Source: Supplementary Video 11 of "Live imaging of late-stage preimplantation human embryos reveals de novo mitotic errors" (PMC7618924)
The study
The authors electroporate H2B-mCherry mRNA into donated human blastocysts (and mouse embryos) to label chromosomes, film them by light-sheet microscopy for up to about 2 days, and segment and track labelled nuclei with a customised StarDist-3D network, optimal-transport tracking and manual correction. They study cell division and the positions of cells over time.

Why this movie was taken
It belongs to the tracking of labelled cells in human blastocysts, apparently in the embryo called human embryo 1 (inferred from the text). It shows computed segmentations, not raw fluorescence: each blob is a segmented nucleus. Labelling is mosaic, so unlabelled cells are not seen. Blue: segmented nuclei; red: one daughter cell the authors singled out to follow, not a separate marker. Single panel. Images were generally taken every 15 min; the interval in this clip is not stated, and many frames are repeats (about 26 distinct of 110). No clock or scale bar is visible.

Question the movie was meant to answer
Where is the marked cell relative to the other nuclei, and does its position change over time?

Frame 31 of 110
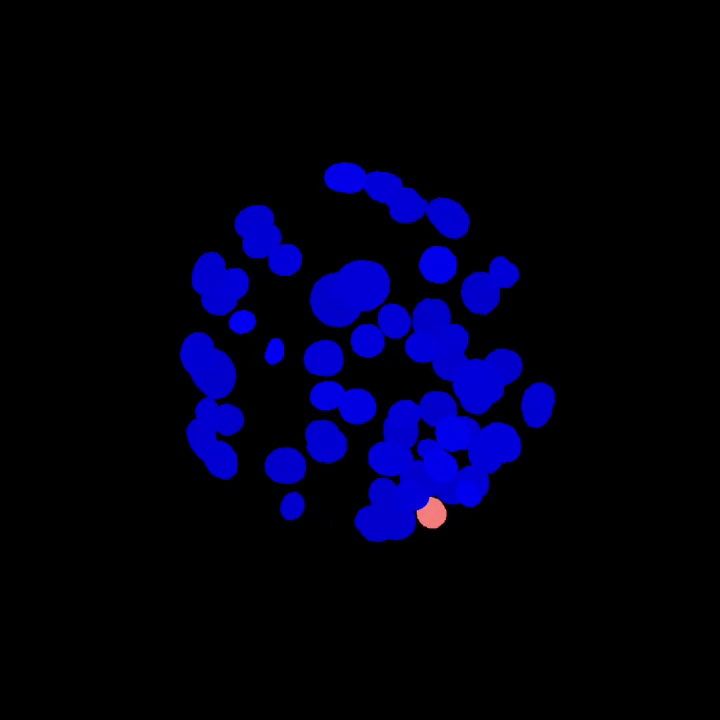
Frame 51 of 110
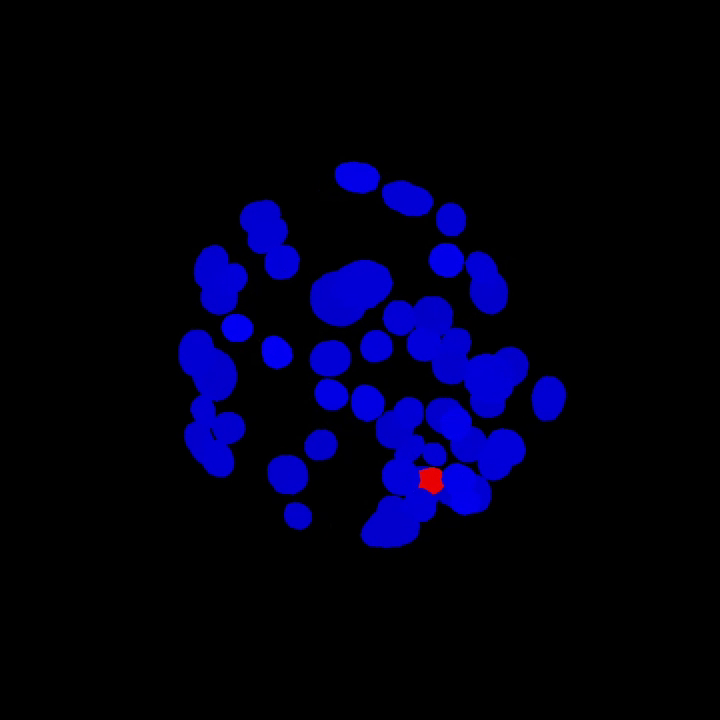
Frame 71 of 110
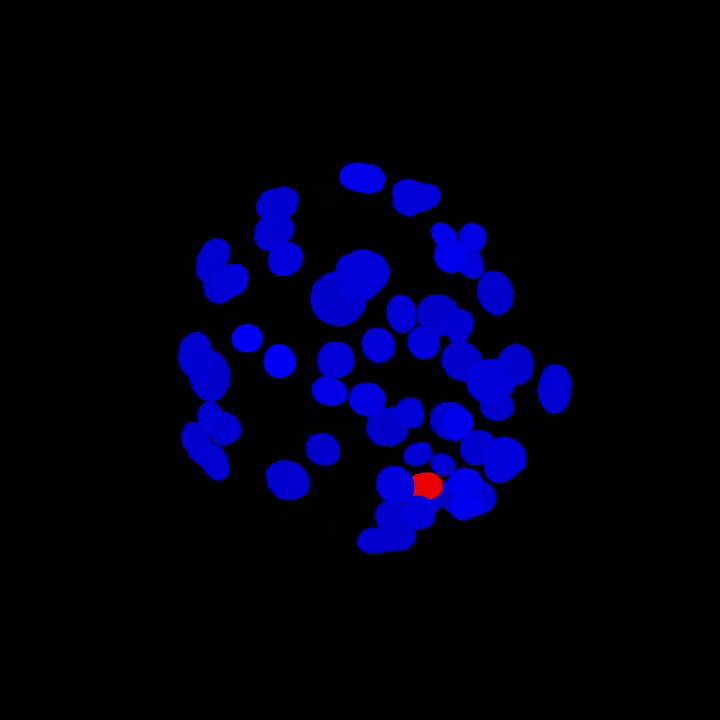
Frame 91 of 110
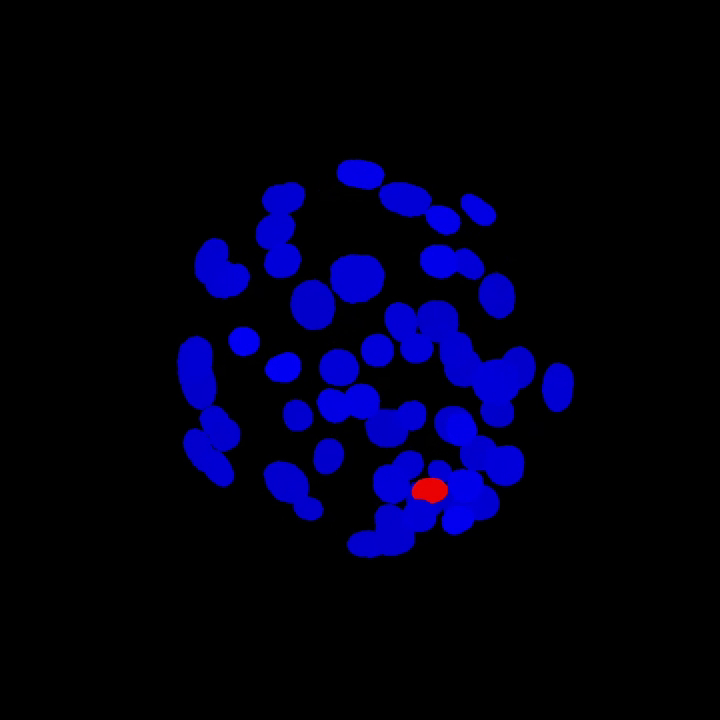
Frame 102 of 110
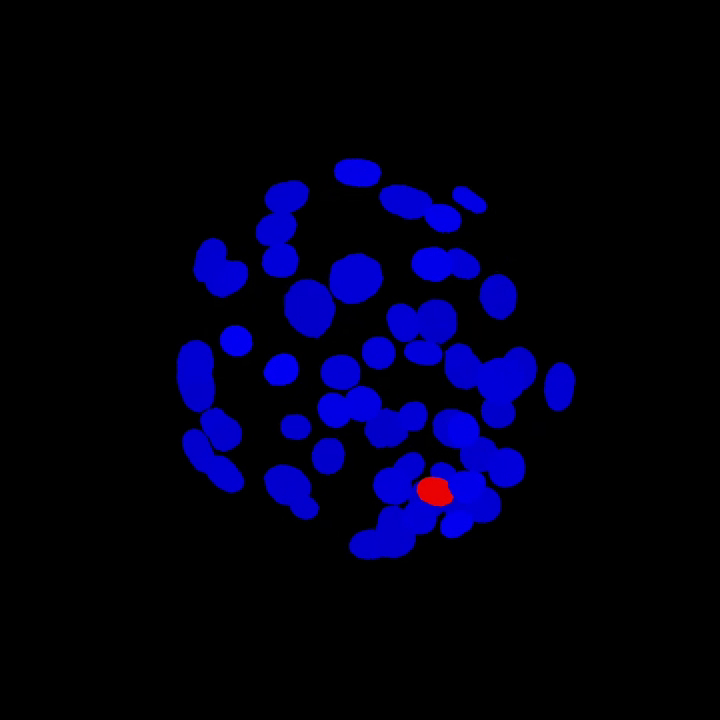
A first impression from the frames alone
The sister pair seems to turn from lying along the wall to lying across it, one daughter going in and the other out. At frame 31 the marked daughter and its small round sister lie at about the same distance from the embryo centre, spaced along the edge. By frames 81-102 the marked daughter is deeper and the nucleus taken as its sister is the outermost nucleus there, close to where the marked daughter was born. By eye the line joining them turns by roughly a right angle. The notes report different final positions, but not this apparently reciprocal move. Inference: the asymmetry may arise after mitosis, by re-orientation of the pair, with the sister sealing the wall as the other leaves. That differs from one cell sinking while the rest stay still. The sister is hard to follow through overlap in frames 51-73.

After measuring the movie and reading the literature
One daughter sinks in; its sister stays out
In one division in one human blastocyst, two daughter nuclei were born side by side along the outer edge, then one moved inward within about 30 minutes while its sister stayed near the surface and later lay outside it.

This is one division in one embryo (1 of 1 marked). The tests that would settle it, 3D tracks against a fitted surface, all other sister pairs, and a membrane label, could not be run, and the one attempted wide control failed. What follows concerns nuclei only.

A cell at the outer edge of a human blastocyst divides over a crowded inner group. The first reader proposed that its daughters are born side by side along the wall and that the pair then turns, one going in and the other out. The turn is there; the exchange is weak at best.

Hidden brightness differences among the blue nuclei behave as track labels, so the sister can be followed through the crowd, and Video 7's colours agree. At birth both nuclei lie at 0.92 of the distance to the edge, axis 90 degrees to the radius. Two states later the marked nucleus is at 0.74 and the axis at 23 degrees, while the sister stays at 0.91-0.94; the axis ends at 5 degrees. Most of the turn therefore comes from one nucleus moving in. At 15 min per state that takes about 30 min.

Video 10 shows the same event from another 3D viewpoint: axis 69 and 85 degrees at birth, 6-13 at the end. Projection alone is thus unlikely. But there the sister starts a little deeper than its partner and ends about 10 px nearer the surface, a small outward shift that partly favours the first reader. Raw chromatin shows the outer site emptied after one daughter stretched inward; an identity swap is unlikely, not excluded.

The sister also slides about 10 degrees along the wall, but an outer neighbour shifts 5.5 degrees the same way, so active covering is not established. By the end of Video 7 the pair's order persists, with a narrower gap and the axis back at 27 degrees. Other pairs may turn too: 8 of 18 candidates in an unreliable pairing did. The single clean control pair did not, but lies away from the rim.

The source paper already states that after division one daughter stayed outside and the other migrated in, and that divisions are mostly tangential. Its figures could not be opened, so Extended Data Fig. 8b may already show the turn. In mouse, position set by movement after division is established (PMC4034423), and control mouse blastocysts show late internalisation (PMC13641924).

What is left is a measured time course for one human case. Cause, surface contact and fate are untested.

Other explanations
1. Reciprocal move, sister outward as the other goes in: main movie against (sister r 0.92 to 0.94 while the embryo expands); Video 10 weakly for (depth 20-30 to 10 px). Any outward part is small. About 0.15.
2. Depth projection or whole-embryo rotation: the second viewpoint argues against; the control pair is weak because it is not at the rim. About 0.05.
3. ID swap at the frame 41-51 jump: raw images show the outer site vacated; the destination is hidden by a bright nucleus, so not excluded. About 0.1.
4. The nucleus moves but the cell keeps a surface foot: untestable without membranes; compatible with everything seen. About 0.25 (overlaps with the best explanation).
5. Sister's slide is local tissue flow: one outer neighbour +5.5 degrees the same way, two inner ones -4 and -2.5. Open, about 0.5.
6. Axis turning is ordinary after division: 8 of 18 unreliable candidate pairs turned 30 degrees or more. Not excluded.

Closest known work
Nearest opened: PMC4034423 (Watanabe 2014, mouse 8- to 32-cell, membrane-resolved): few inside cells arise directly by division, more by later movement, and division angle predicts fate poorly. Same principle; differs in species, stage and cell-level data. What is left as new: a single human blastocyst example with a time course of the sister axis.

PMC7618924 (source, opened): same event and same final positions; the axis time course is not in the text read.

PMC13641924 (mouse TEAD4, opened): control blastocyst-stage clones internalised by asymmetric division (16 events) or apical constriction (7 events) across 16 embryos; its abstract also mentions repositioning after division in TEAD4-deficient cells. Differs in species; has membranes.

PMC6892278 and PMC10226985: abstracts only, not opened; division orientation and loss of apical cortex on internalisation.

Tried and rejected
A check, automatic pairing of Video 7 births by colour as a wider control: colours are reused and it missed the known pair, so it is not used as evidence, but its 8 of 18 turns of 30 degrees or more are reported as adverse. A check, first Video 7 radial measurement: gave axis 29-65 degrees and radii 0.5-0.7, but its hull included panel furniture and it lost the rose nucleus; replaced by a check, whose radii are still approximate (R jumps near frame 961). A check neighbour traces 'green left' and 'green low' merged onto one nucleus and were discarded.

